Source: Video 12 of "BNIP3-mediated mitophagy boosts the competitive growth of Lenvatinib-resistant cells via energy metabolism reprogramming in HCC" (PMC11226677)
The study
The authors grow human Huh7 liver cancer cells in rising doses of the drug lenvatinib for 6 months to obtain a resistant line (Huh7R). They culture resistant and sensitive cells together and ask how each population behaves and what part energy metabolism plays.

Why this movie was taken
It is the low glucose condition in a set of three co-cultures; the other two are an untreated control and a Calcitriol treatment. Huh7R (unlabelled) and drug-sensitive Huh7m (Huh7 stably expressing mCherry, red) were mixed at 1:1. mCherry only identifies the sensitive cells; it is not a death or metabolism reporter. Grey shows all cells. Single panel, 10X objective, high content imaging system. Imaging began after attachment, with one image every 30 min for 48 h; the file has 481 frames, more than that interval would give, so time per frame is uncertain. No clock or scale bar is visible; the glucose concentration is not given.

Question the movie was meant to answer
How do the numbers and appearance of red and unlabelled cells change over time when they share low glucose medium?

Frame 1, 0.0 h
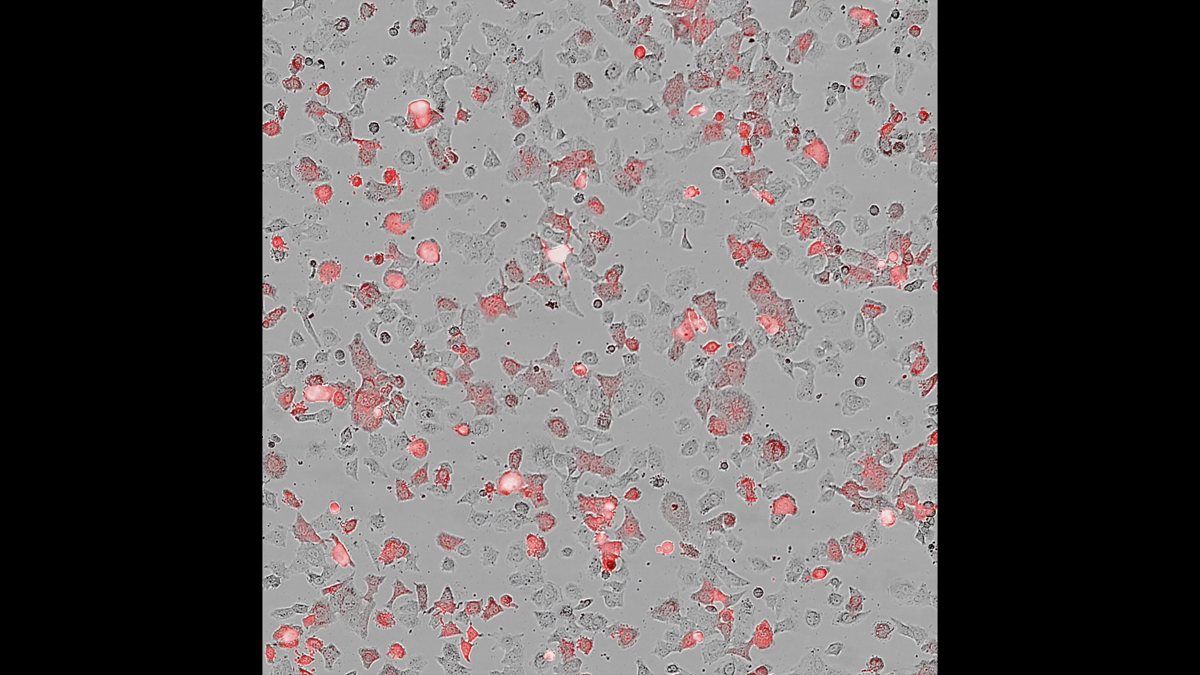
Two lineages of the same human liver cancer, mixed 1:1, are settling on a shared surface and drawing on one limited glucose supply. Huh7 cells are adherent and epithelial-like. Cancer cells of this kind typically take up much glucose for glycolysis, which supplies ATP and biosynthetic precursors, while mitochondria can also burn glutamine and fatty acids. Six months of lenvatinib selection may have changed that balance in Huh7R, so scarce glucose tests which population can keep its energy supply, adhesion and division going, and whether neighbours compete for fuel.

At the start both populations are attached and interspersed, as single cells and small islands with much open substrate, so space is not yet limiting. Many unlabelled cells lie flat and thin, with visible nuclei and nucleoli. Many mCherry-positive Huh7m cells are also spread, some with pointed processes, but others are compact or have knobbly edges. Round, dark cells occur in both groups; they could be incompletely spread, mitotic or dying, and one frame cannot separate these. Small particles between cells probably include debris from plating.

mCherry varies greatly between Huh7m cells, probably reflecting expression level and cell thickness, so the dimmest could be mistaken for Huh7R. This frame is the baseline; it shows no glucose response yet.

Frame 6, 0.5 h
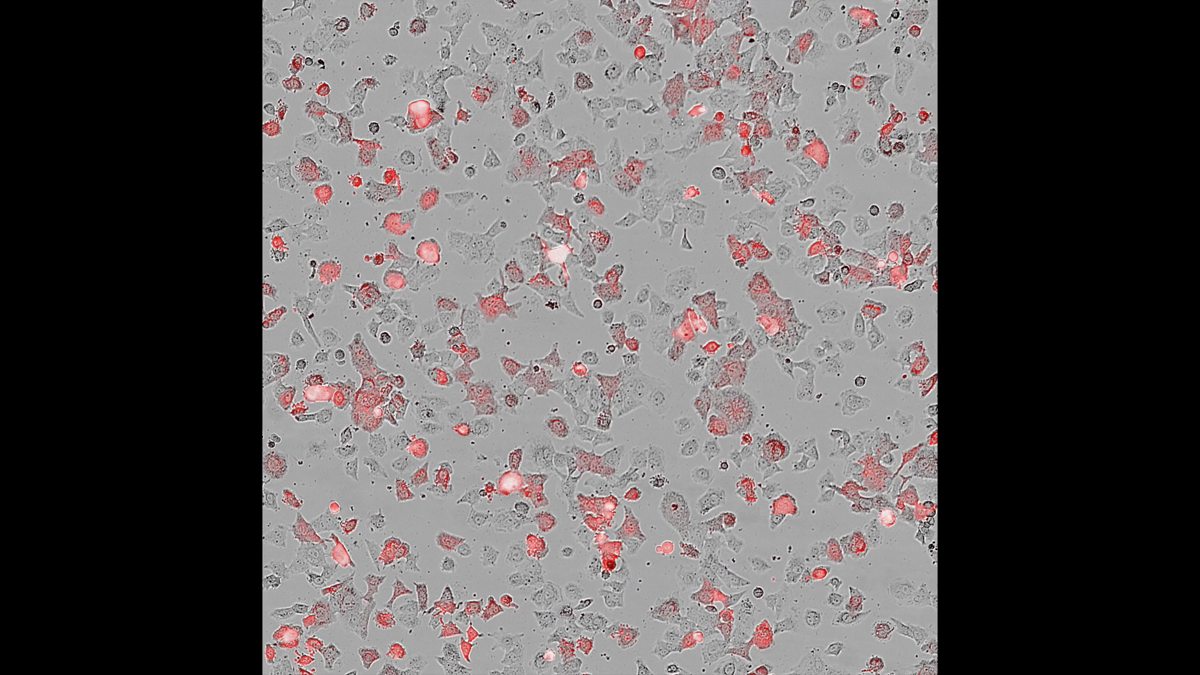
Neither population has visibly changed. Individual Huh7R and Huh7m cells keep the same outlines, contacts and positions, and the round cells in both groups have neither flattened, divided nor broken up, so they remain unclassified.

This stillness probably says little about metabolism. Living adherent cells normally ruffle their edges and shift organelles within half an hour, even when short of fuel, yet here even fine processes and loose particles stay put. With 481 frames from an acquisition of one image every 30 min, each image was probably repeated about five times, so these frames may show a single moment. The match therefore can't be read as arrested motility or as tolerance of low glucose, and the baseline still stands.

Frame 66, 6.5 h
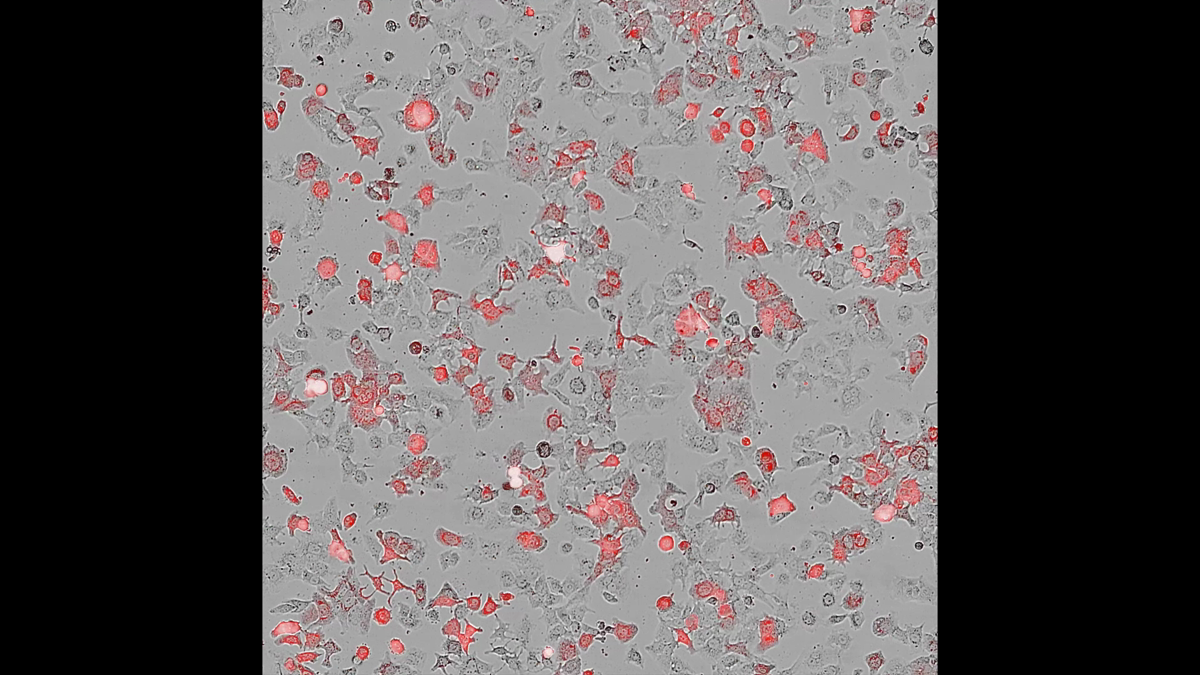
Both populations are still finishing attachment and spreading, so adhesion, actin-driven protrusion and at least some division remain affordable in low glucose. Many Huh7R cells have flattened until their outlines are faint and have joined neighbours in thin sheets. Huh7m cells have spread too, but several now have angular or starlike bodies with narrow processes. One compact cell near the centre became bipolar within about two hours and kept that form. Such shapes could be exploratory protrusions or edges left behind as the cell body contracts, so they do not yet show energy stress.

One Huh7m cell rounded up at about 3.5 h, became a doublet by 5.5 h and was re-spreading as a pair by 6.5 h, consistent with mitosis. A very bright Huh7m cell is now two small round lobes, either late division or shrinkage with fragmentation. Round cells persist in both groups, with no clear selective loss. Cells change visibly from hour to hour, supporting repeated images as the cause of the earlier stillness.

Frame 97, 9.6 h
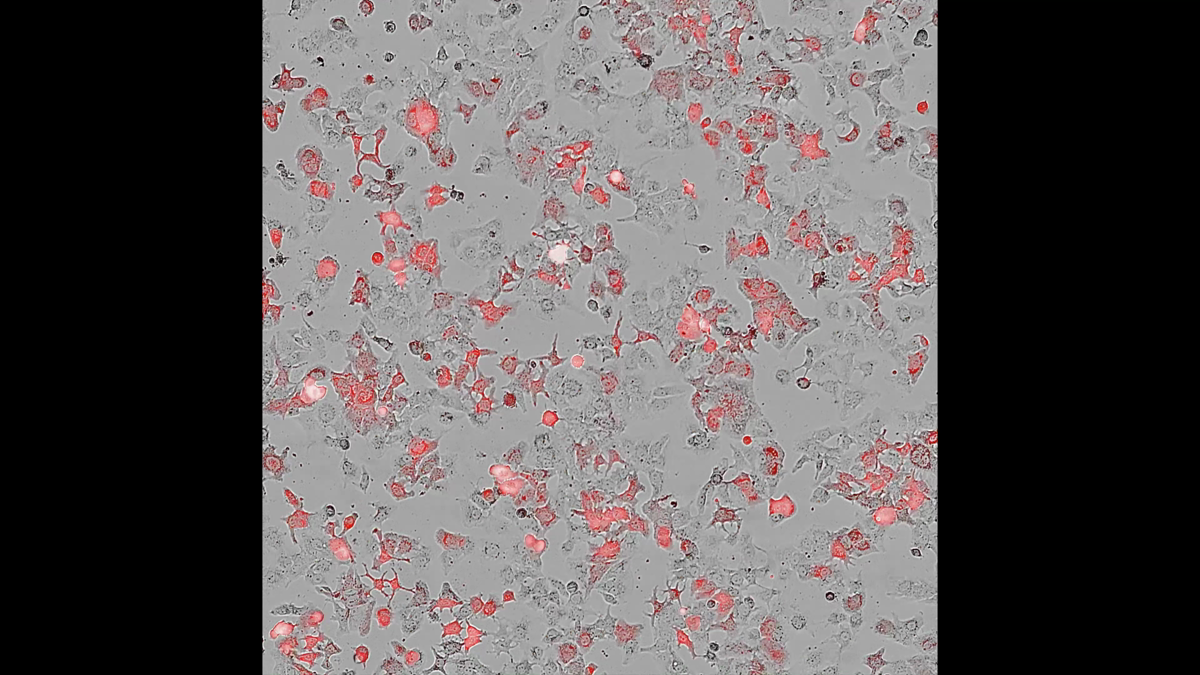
Division remains affordable in low glucose, at least for many Huh7m cells. The very bright two-lobed Huh7m cell left unresolved at 6.5 h has re-spread as two broad daughters, so it was dividing, not fragmenting. Several other Huh7m cells round up and brighten, as their volume gathers into a thicker body, then become pairs, some within about an hour. An angular cell below the centre rounds at 7.0 h, is a pair by 8.0 h and is spreading by 8.6 h. At least one dark, round unlabelled cell also becomes a pair and flattens, probably a Huh7R division; their thinness and lack of label make such events easier to miss.

Other Huh7m cells fare differently. One with adjacent fragments at 6.5 h becomes a pale sphere that neither divides nor re-spreads, and a few are dark and knobbly, perhaps dying. Others have drawn into starlike bodies with long processes, possibly from contraction. Huh7R sheets stay flat, but no population shift is clear.

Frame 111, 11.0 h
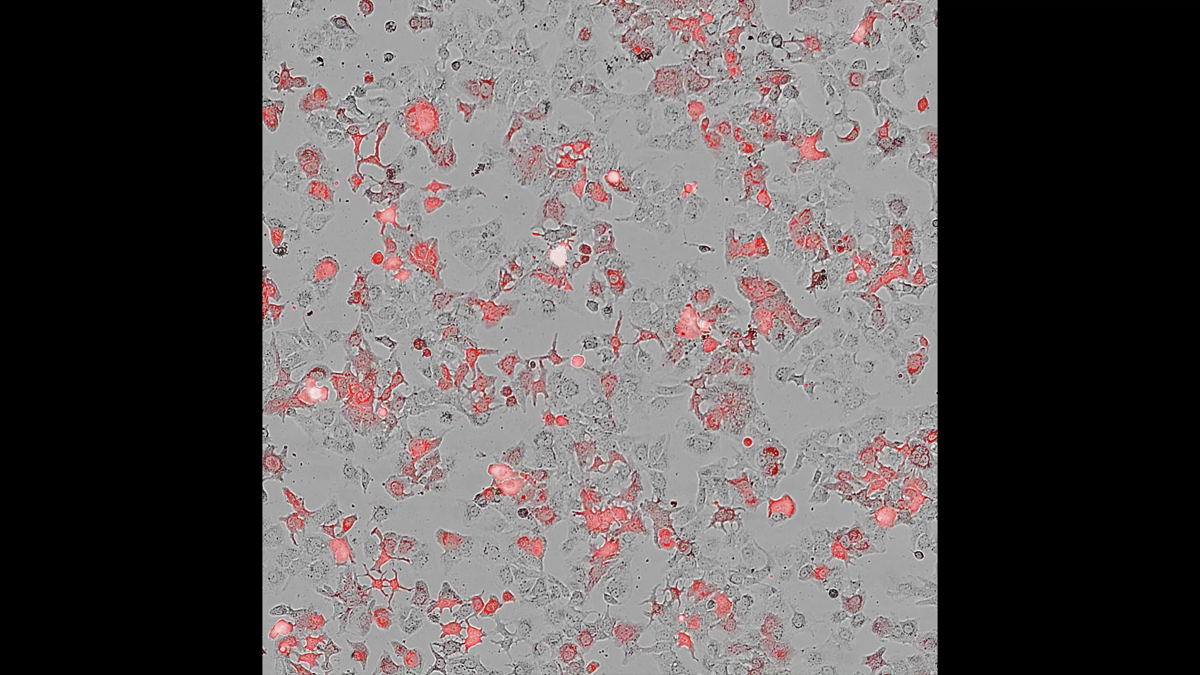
Both populations are still dividing, and the Huh7R evidence is now stronger. A dark, round unlabelled cell right of centre splits into two by 10.1 h, and the pair is flattening with short processes by 11.0 h. This is consistent with mitosis followed by re-adhesion, so low glucose has not yet stopped unlabelled cells from completing the cycle.

Several Huh7m cells divide too. One next to the very bright cell near the centre is round by 10.1 h and a doublet by 10.8 h, and a compact bright one below centre rounds up and is a pair by 11.0 h. Another has separated by 10.1 h, but its products stay small and round, so their recovery is unsettled.

Other Huh7m cells stay stuck: the pale sphere neither divides nor spreads, probably because it is dying or dead, and starlike cells keep their processes. Most Huh7R cells remain flat. Stored fuel or other nutrients may be supporting this growth; neither lineage is clearly being lost.

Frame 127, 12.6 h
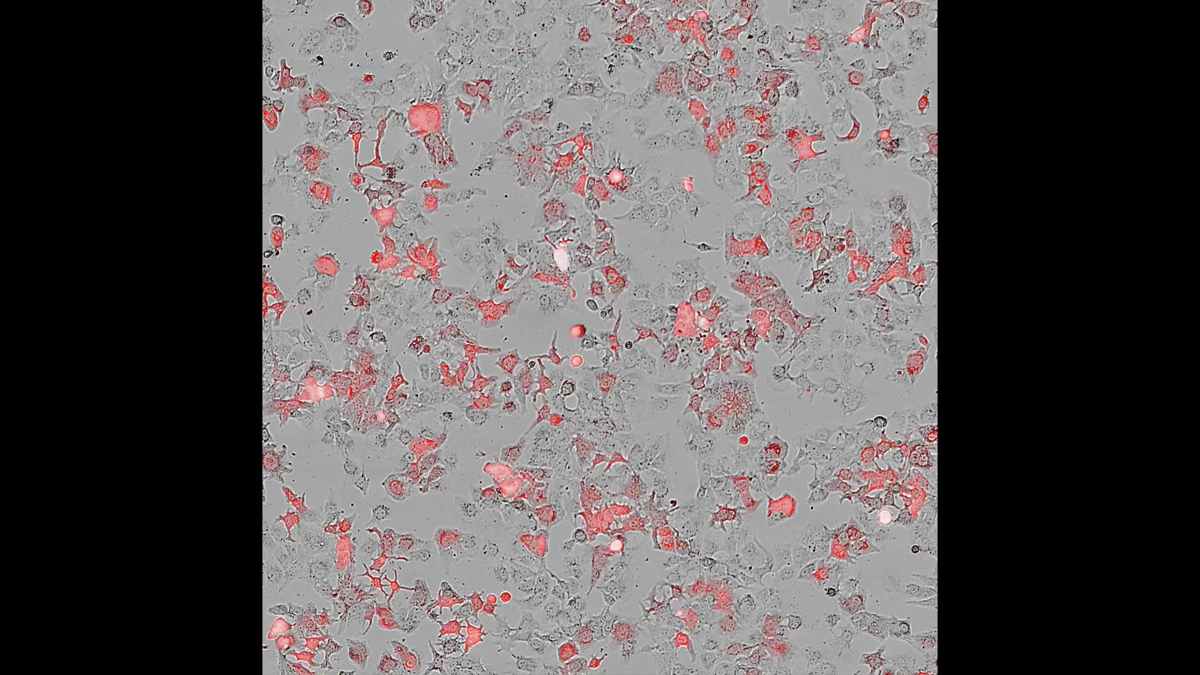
Both lineages continue to remodel their adhesions and probably to cycle, so the low glucose has not produced a general shutdown. A flat Huh7R cell below the pale sphere draws in by 12.1 h, with spiky retraction edges, and is a compact ball by 12.6 h. This is consistent with entry into mitosis, when cells dismantle adhesions and stiffen their cortex, but stress-induced detachment is still possible because it has not divided.

The small Huh7m pair nearby is recovering unequally: one daughter spreads into a spindle with a long process, while its sister stays compact. In the large left-hand island, a thick Huh7m region flattens by 11.8 h; its mCherry dims, probably because the cytoplasm thins. Bright Huh7m cells below centre and toward the lower right round up, with no visible division yet.

Another round Huh7m cell appears abruptly above the persistent pale sphere at 12.6 h, probably drifting in after detaching elsewhere. Neither lineage shows a clear net loss.

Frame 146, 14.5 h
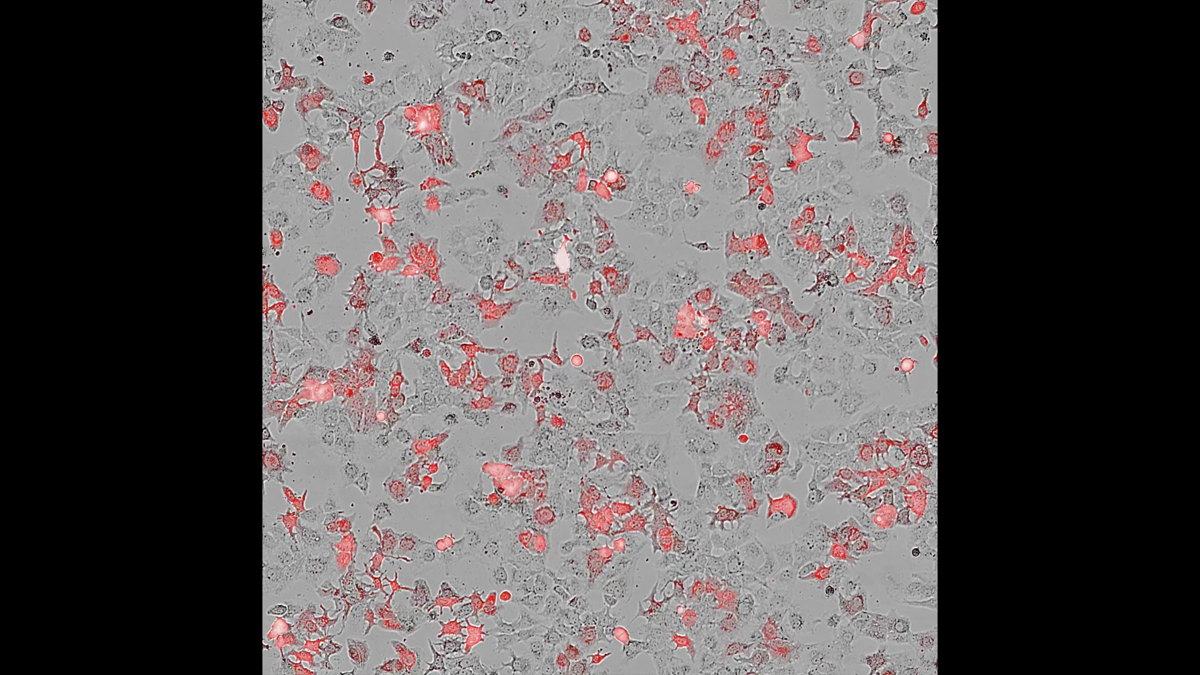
Death now runs alongside division in the unlabelled population. The Huh7R cell that rounded below the pale sphere breaks into dark granules between 12.9 and 13.2 h, and the pieces scatter by 14.5 h. Its rounding therefore now looks like the start of death, probably apoptotic, rather than the mitosis I favoured at 12.6 h. A second round unlabelled cell, right of the large left-hand island, collapses into a dark clump by 14.2 h. Two such cells don't establish glucose deprivation as the cause.

Other cells still complete the cycle. The bright Huh7m cell below centre is a pair by 13.2 h, while the one toward the lower right elongates and then re-spreads, probably also after dividing. An unlabelled cell near the first pair becomes a doublet and flattens, consistent with Huh7R mitosis.

The round Huh7m cell above the pale sphere vanishes by 13.2 h, supporting the idea that it was loose. Neither lineage shows a clear net loss.

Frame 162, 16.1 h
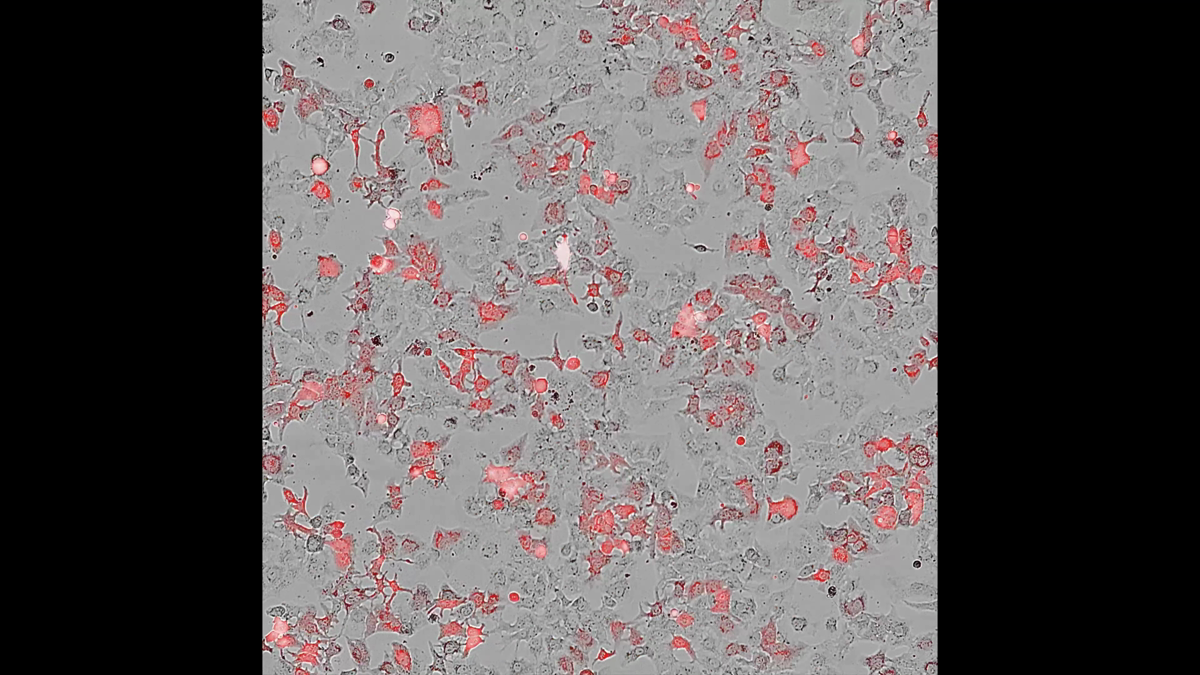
Both lineages are still getting through mitosis in low glucose, and starlike shape now looks less like a sign of failing Huh7m cells. The bright starlike Huh7m cell below the process-bearing group at upper left shortens its arms, becomes a ball by 15.3 h and is a doublet by 16.1 h. Mitotic cells typically dismantle adhesions and raise cortical tension to round up, so this one kept enough energy and contractility to do so. My earlier grouping of starlike cells with "stuck" ones was therefore too broad.

Above the bright central cell, a round Huh7m cell is a pair by 14.8 h and re-spreads by 16.1 h. An unlabelled round cell below and left of that central cell also pairs by 14.8 h and flattens, probably a Huh7R division. Two more Huh7m cells have rounded, one at upper left and one beside the scattered Huh7R debris, with fates still open. The old pale sphere still hasn't divided or spread. Neither lineage shows a clear net loss.

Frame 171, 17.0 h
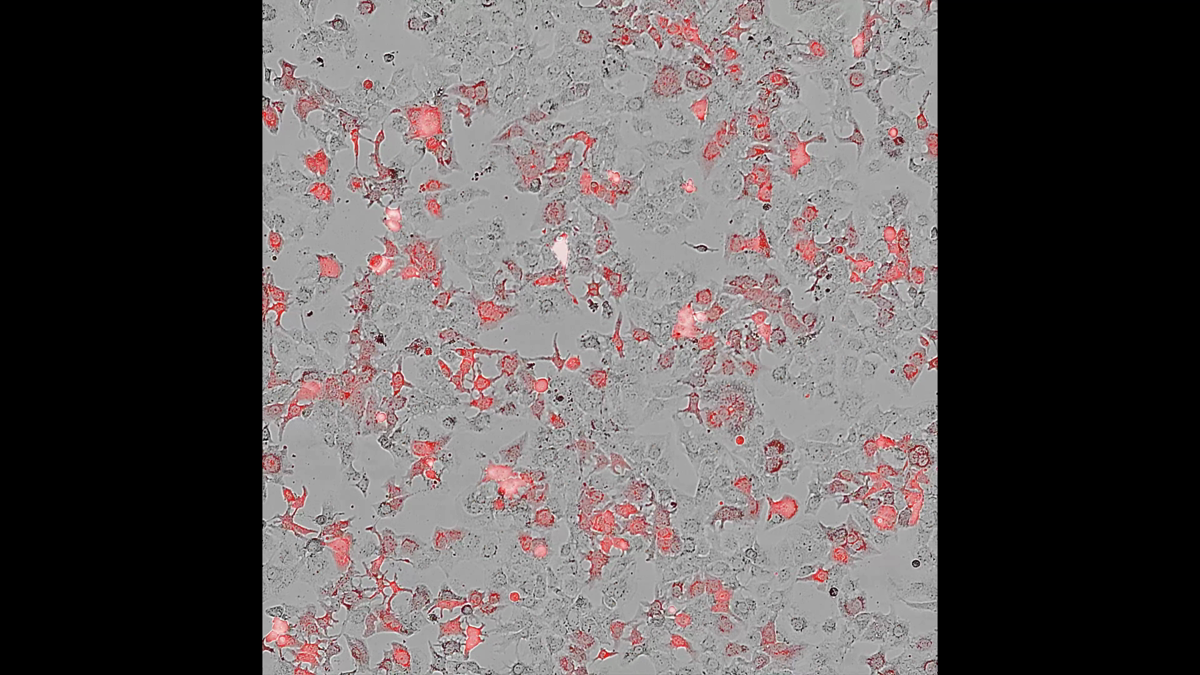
Re-adhesion after mitosis dominates this interval. The round Huh7m cell at upper left, whose fate was open at 16.1 h, flattens between 16.4 and 16.6 h into a jagged, notched body, probably two daughters spreading side by side, although no clear doublet was seen. The doublet from the starlike cell also broadens, losing its bright, thick rims as its daughters regain contact with the substrate. A lower-centre Huh7m pair flattens too. Rebuilding adhesions and driving actin outward costs ATP, so these cells still have a usable supply.

New rounding appears in both lineages: a Huh7m cell in the right-hand island and an unlabelled cell beneath the flat Huh7m patch above centre, with fates open. The dark, round unlabelled cell below the small starlike cell near the centre shrinks into irregular dark clumps, probably another Huh7R death.

The round Huh7m cell beside the older debris stays undivided, and a small ring-like Huh7m body near the bright central cell disappears, so it was probably loose. Neither lineage shows a clear net loss.

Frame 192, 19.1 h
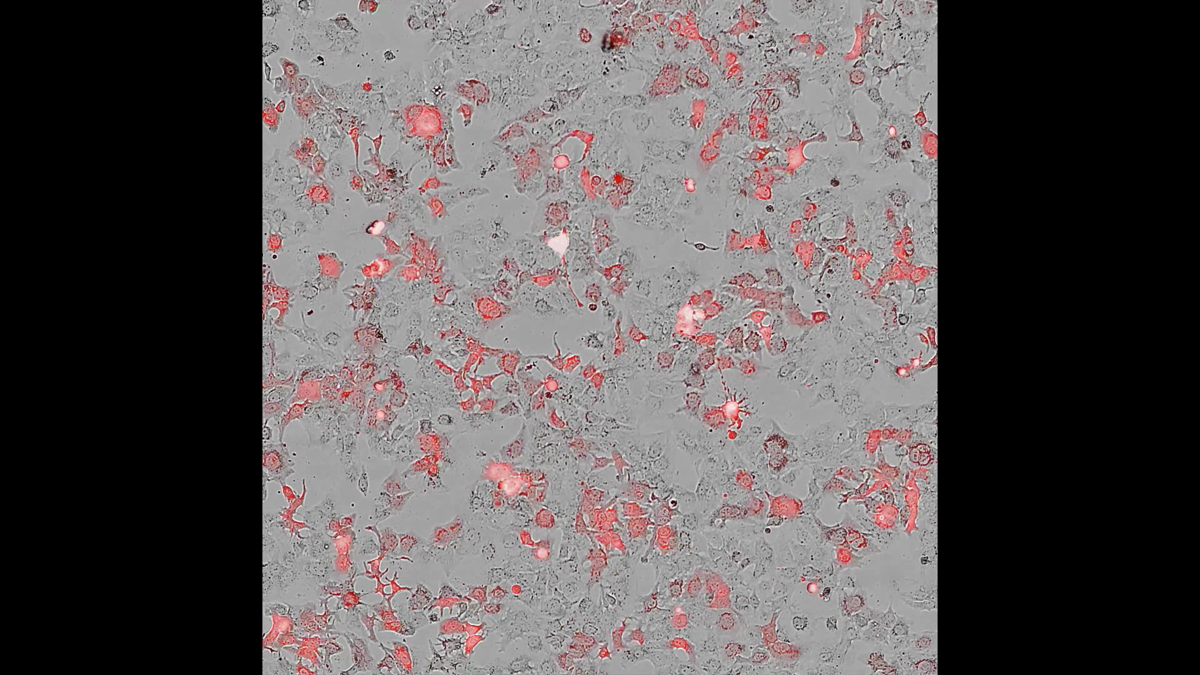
Loss of adhesion and probable death become more evident among Huh7m cells while others keep dividing, so low glucose, if it matters here, isn't affecting them uniformly. The large granular Huh7m patch right of centre collapses between 17.4 and 17.7 h into a bright body. By 19.1 h it bristles with retraction fibres and a beaded thread, consistent with contraction as adhesions fail, but mitotic rounding isn't excluded. The newborn pair from the starlike Huh7m cell spreads until about 17.3 h, then shrinks to less than half its area by 18.3 h and is one dark-rimmed blob by 19.1 h, so finishing mitosis didn't secure anchorage and its daughters are probably dying. The small starlike cell near the centre gives way to a dark ball by 17.4 h. A bright, round Huh7m cell drifts near the right-hand island and is gone by 19.1 h, probably detached.

Division still works: a Huh7m cell in the lower-left network rounds by 17.4 h, is a pair by 18.4 h and re-spreads. Another, below centre, pairs by 18.8 h. The round cell beside the older debris remains undivided after about three hours, suggesting mitotic delay or death. Huh7R sheets persist, and overall numbers show no clear selective loss.

